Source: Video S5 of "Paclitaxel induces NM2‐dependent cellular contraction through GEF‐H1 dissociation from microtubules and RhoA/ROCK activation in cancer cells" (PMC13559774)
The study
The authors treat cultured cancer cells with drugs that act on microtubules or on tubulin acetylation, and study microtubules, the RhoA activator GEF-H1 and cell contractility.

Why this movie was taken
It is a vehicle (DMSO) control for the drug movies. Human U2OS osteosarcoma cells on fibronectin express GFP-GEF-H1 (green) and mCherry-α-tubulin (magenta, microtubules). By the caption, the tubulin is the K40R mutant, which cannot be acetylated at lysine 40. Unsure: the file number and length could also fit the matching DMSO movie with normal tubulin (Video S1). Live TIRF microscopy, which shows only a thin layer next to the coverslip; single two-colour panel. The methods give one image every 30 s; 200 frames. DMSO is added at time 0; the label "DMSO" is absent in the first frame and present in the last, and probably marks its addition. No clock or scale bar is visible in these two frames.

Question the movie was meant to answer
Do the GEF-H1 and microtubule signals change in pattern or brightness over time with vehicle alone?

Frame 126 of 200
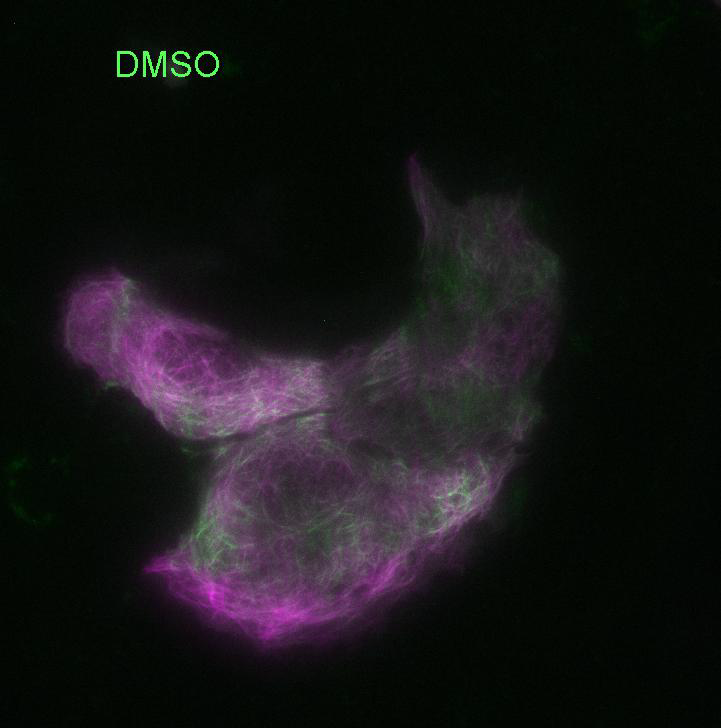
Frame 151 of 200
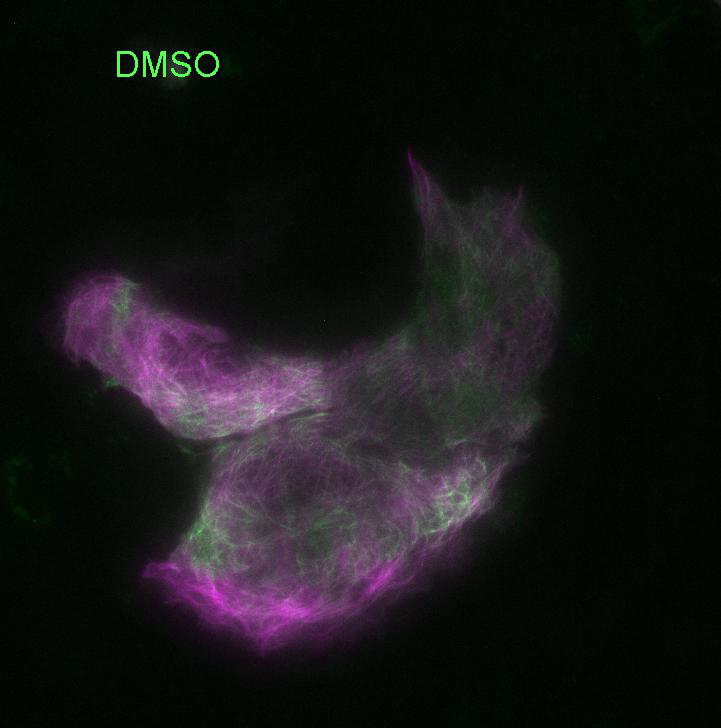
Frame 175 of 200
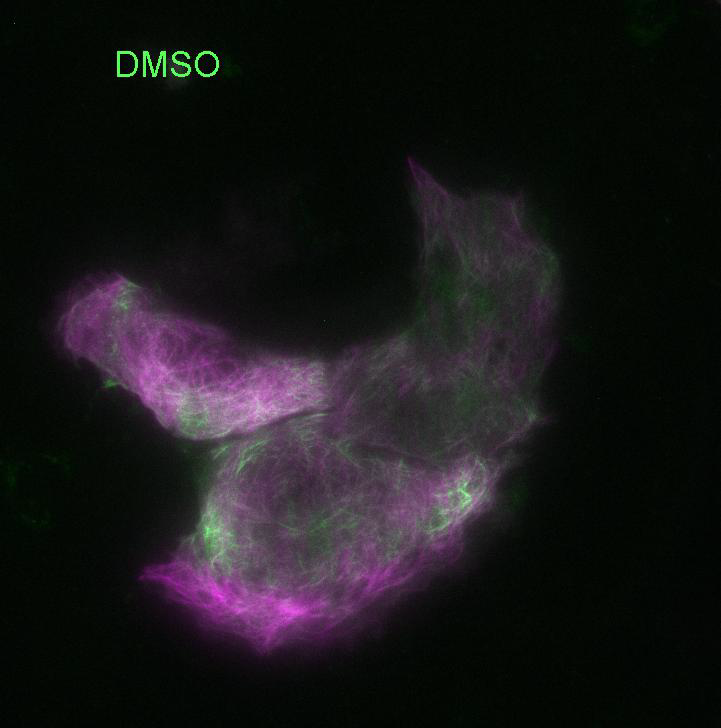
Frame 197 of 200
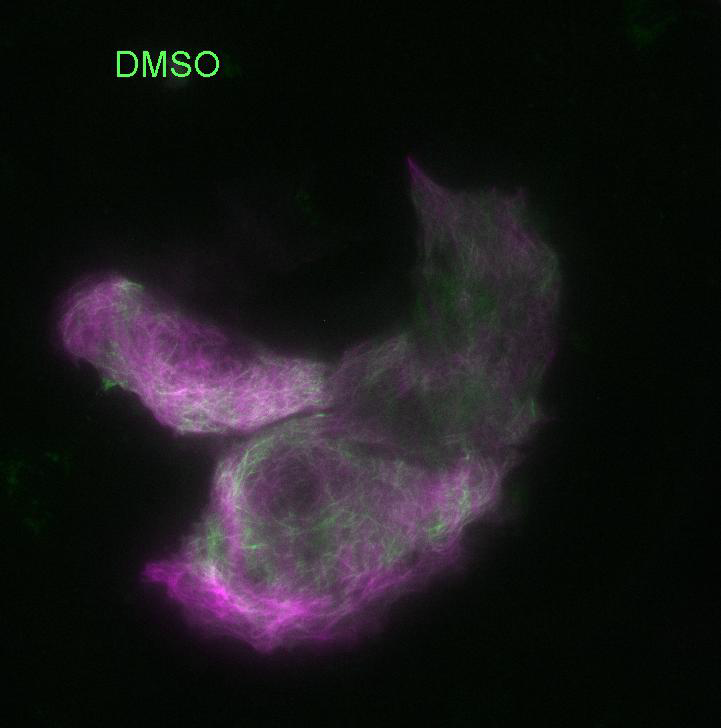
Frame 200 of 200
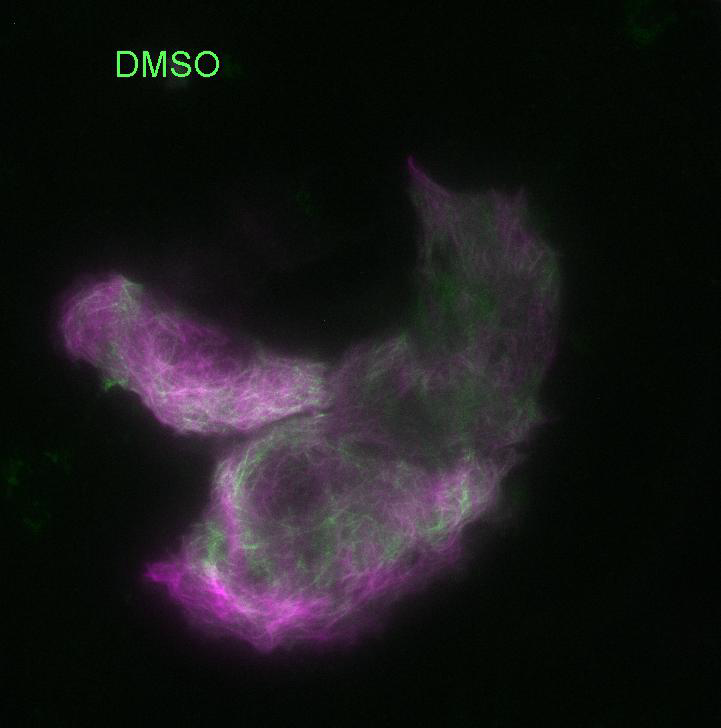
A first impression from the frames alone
A GEF-H1-rich edge becomes a tubulin-rich, GEF-H1-poor band within minutes, with GEF-H1 filaments left on both sides. Seen: at frame 177 the flank carries its brightest compact GEF-H1 patch. By frame 182 a long tubulin-dominated band runs along the same flank, and GEF-H1 lies on weaker filaments beside it. The band persists to frame 200. Known: microtubule-bound GEF-H1 is held largely inactive, and its release can activate RhoA. Inference: either GEF-H1-poor microtubules were swept into the flank, or sudden bending or compression of microtubules reduced GEF-H1 binding in place. The second would be a mechanically triggered local unloading without depolymerisation. The notes treat this mainly as redistribution, but the band's low GEF-H1-to-tubulin ratio is not explained by TIRF height alone, because approach to the coverslip should brighten both markers.

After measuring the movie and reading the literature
A cell edge snaps back and sorts GEF-H1
In one untreated control cell, a concave edge suddenly recoiled between two 30-second frames; the GEF-H1 patch there broke up, about three quarters of the lost signal reappeared close by, and a tubulin-rich, GEF-H1-poor ridge was left in its place.

What could not be tested comes first: filaments cannot be followed through the 30 s step, and there is no control binding protein, Rho, actin, adhesion or membrane marker. This is one event in one cell.

The observation itself is real. In this vehicle control a GEF-H1-rich patch on the broad cell's free flank compacts at frame 172, stays bright to 179 and changes abruptly by 181. The rest of the cell and the background stay level, so it is no splice or focus step. In the band tubulin rises 14% and GEF-H1 falls 34%; their ratio goes from 1.04 to 0.61 and is 0.67 near the end. GEF-H1 lies on both sides.

The edge recoils by several pixels, and GEF-H1 signal in the gap to the neighbouring cell falls by a third at the same time. A failed adhesion or bridge is a natural cause, but is inferred.

Did GEF-H1 move, or come off the microtubules? Mostly it seems to have moved. It rises above and below the old patch far beyond quiet-frame noise, and tubulin rises there too. The tubulin ridge was already present, drifts without a jump from x225 to x232 and partly keeps its texture while GEF-H1 loses its pattern. I read this as GEF-H1-rich material displaced from a GEF-H1-poor ridge, at about 60%. Arrival of the band whole from the margin fits badly, because the ridge pre-exists.

Several measurements go against a pure displacement. After normalising to the rest of the cell, only about three quarters of the lost GEF-H1 reappears: the net is -3.2%, outside 26 quiet comparisons, while tubulin nets +3.5%. The inner line gains GEF-H1 with little tubulin. Tubulin motion does not predict the GEF-H1 pattern. Partial unloading, or layers moving in and out of the thin TIRF field, could explain these. Penetration and azimuth were set per colour, and such ratios depend on height.

No comparable snap was confirmed in 5 other movies, although the ratio scan alone gave large hits in some. The passages read in the paper do not mention the event, and its pictured time points end before it; no figure or supplement could be opened. GEF-H1-poor microtubule subsets are already known (PMC13751295). What is left as new is their sudden rearrangement at one recoiling edge. No change in binding or in RhoA is shown.

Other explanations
1. Unloading from microtubules in place (mechanical), about 0.17. For: ridge position and part of its texture persist while GEF-H1 drops 34%; 25% of the lost GEF-H1 signal is not recovered nearby; inner line gains GEF-H1 without matching tubulin. Against: most of the signal reappears structured within 30-90 s and, above and below, with tubulin; no rise in diffuse signal was seen in fine contrast, though TIRF would miss GEF-H1 leaving in depth. Bending was not measured.
2. Optics or height, about 0.13 as main cause. Penetration (90-130 nm) and azimuth were set per colour, and two-colour TIRF ratios depend on height (PMC4595625). The net changes (-3.2% and +3.5%) fit material moving in and out of the field. One layer changing height should move both colours the same way, so this needs two layers moving differently.
3. GEF-H1-poor microtubules swept in whole from the margin, about 0.08. For: the margin has ratio about 0.4-0.5 and the band joins it. Against: the ridge pre-exists and drifts 1-2 px per frame; kymographs show no rise from the margin.
4. Compression, splice, bleaching, saturation, global focus: <0.02. Compression limits filament tracing.

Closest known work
Nearest opened: PMC13751295 (passages). In U2OS cells GFP-GEF-H1 is barely detected on acetylated or StableMARK-labelled microtubules and binds most others. Same: GEF-H1-poor next to GEF-H1-rich microtubules in untreated cells. Left as new: their abrupt spatial rearrangement during one spontaneous edge recoil; the binding state itself is not shown to change.
PMC13559774 (source, opened): same heterogeneity in Fig. 7E caption; release there is drug-induced.
PMC11217342 (opened, passages): microtubule targeting and withdrawal at adhesions, GEF-H1-dependent traction, adhesion sliding and disassembly. Differs: optogenetic, no GEF-H1/tubulin ratio at a recoiling edge in the passages read.
PMC4595625 (opened, passages): two-colour TIRF ratio reports height; supports rival 2.
PMC11519374 (abstract only): TBC1D3C releases GEF-H1 without disturbing microtubules.
Seven searches showed no report of GEF-H1 redistribution during spontaneous retraction; absence from these is weak evidence.

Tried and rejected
Dense optical flow: failed; motion too large or non-rigid. Block matching: shifts of 0-2 px only, so it does not show transport over tens of pixels. My first conservation test (raw flank sum) was too coarse and is withdrawn as evidence of full conservation; the normalised test shows a 25% shortfall of the lost signal. Frame 153's outlier is a brief green rise outside the cell, gone by frame 154, unrelated. Event scans in six movies looked for repeats.

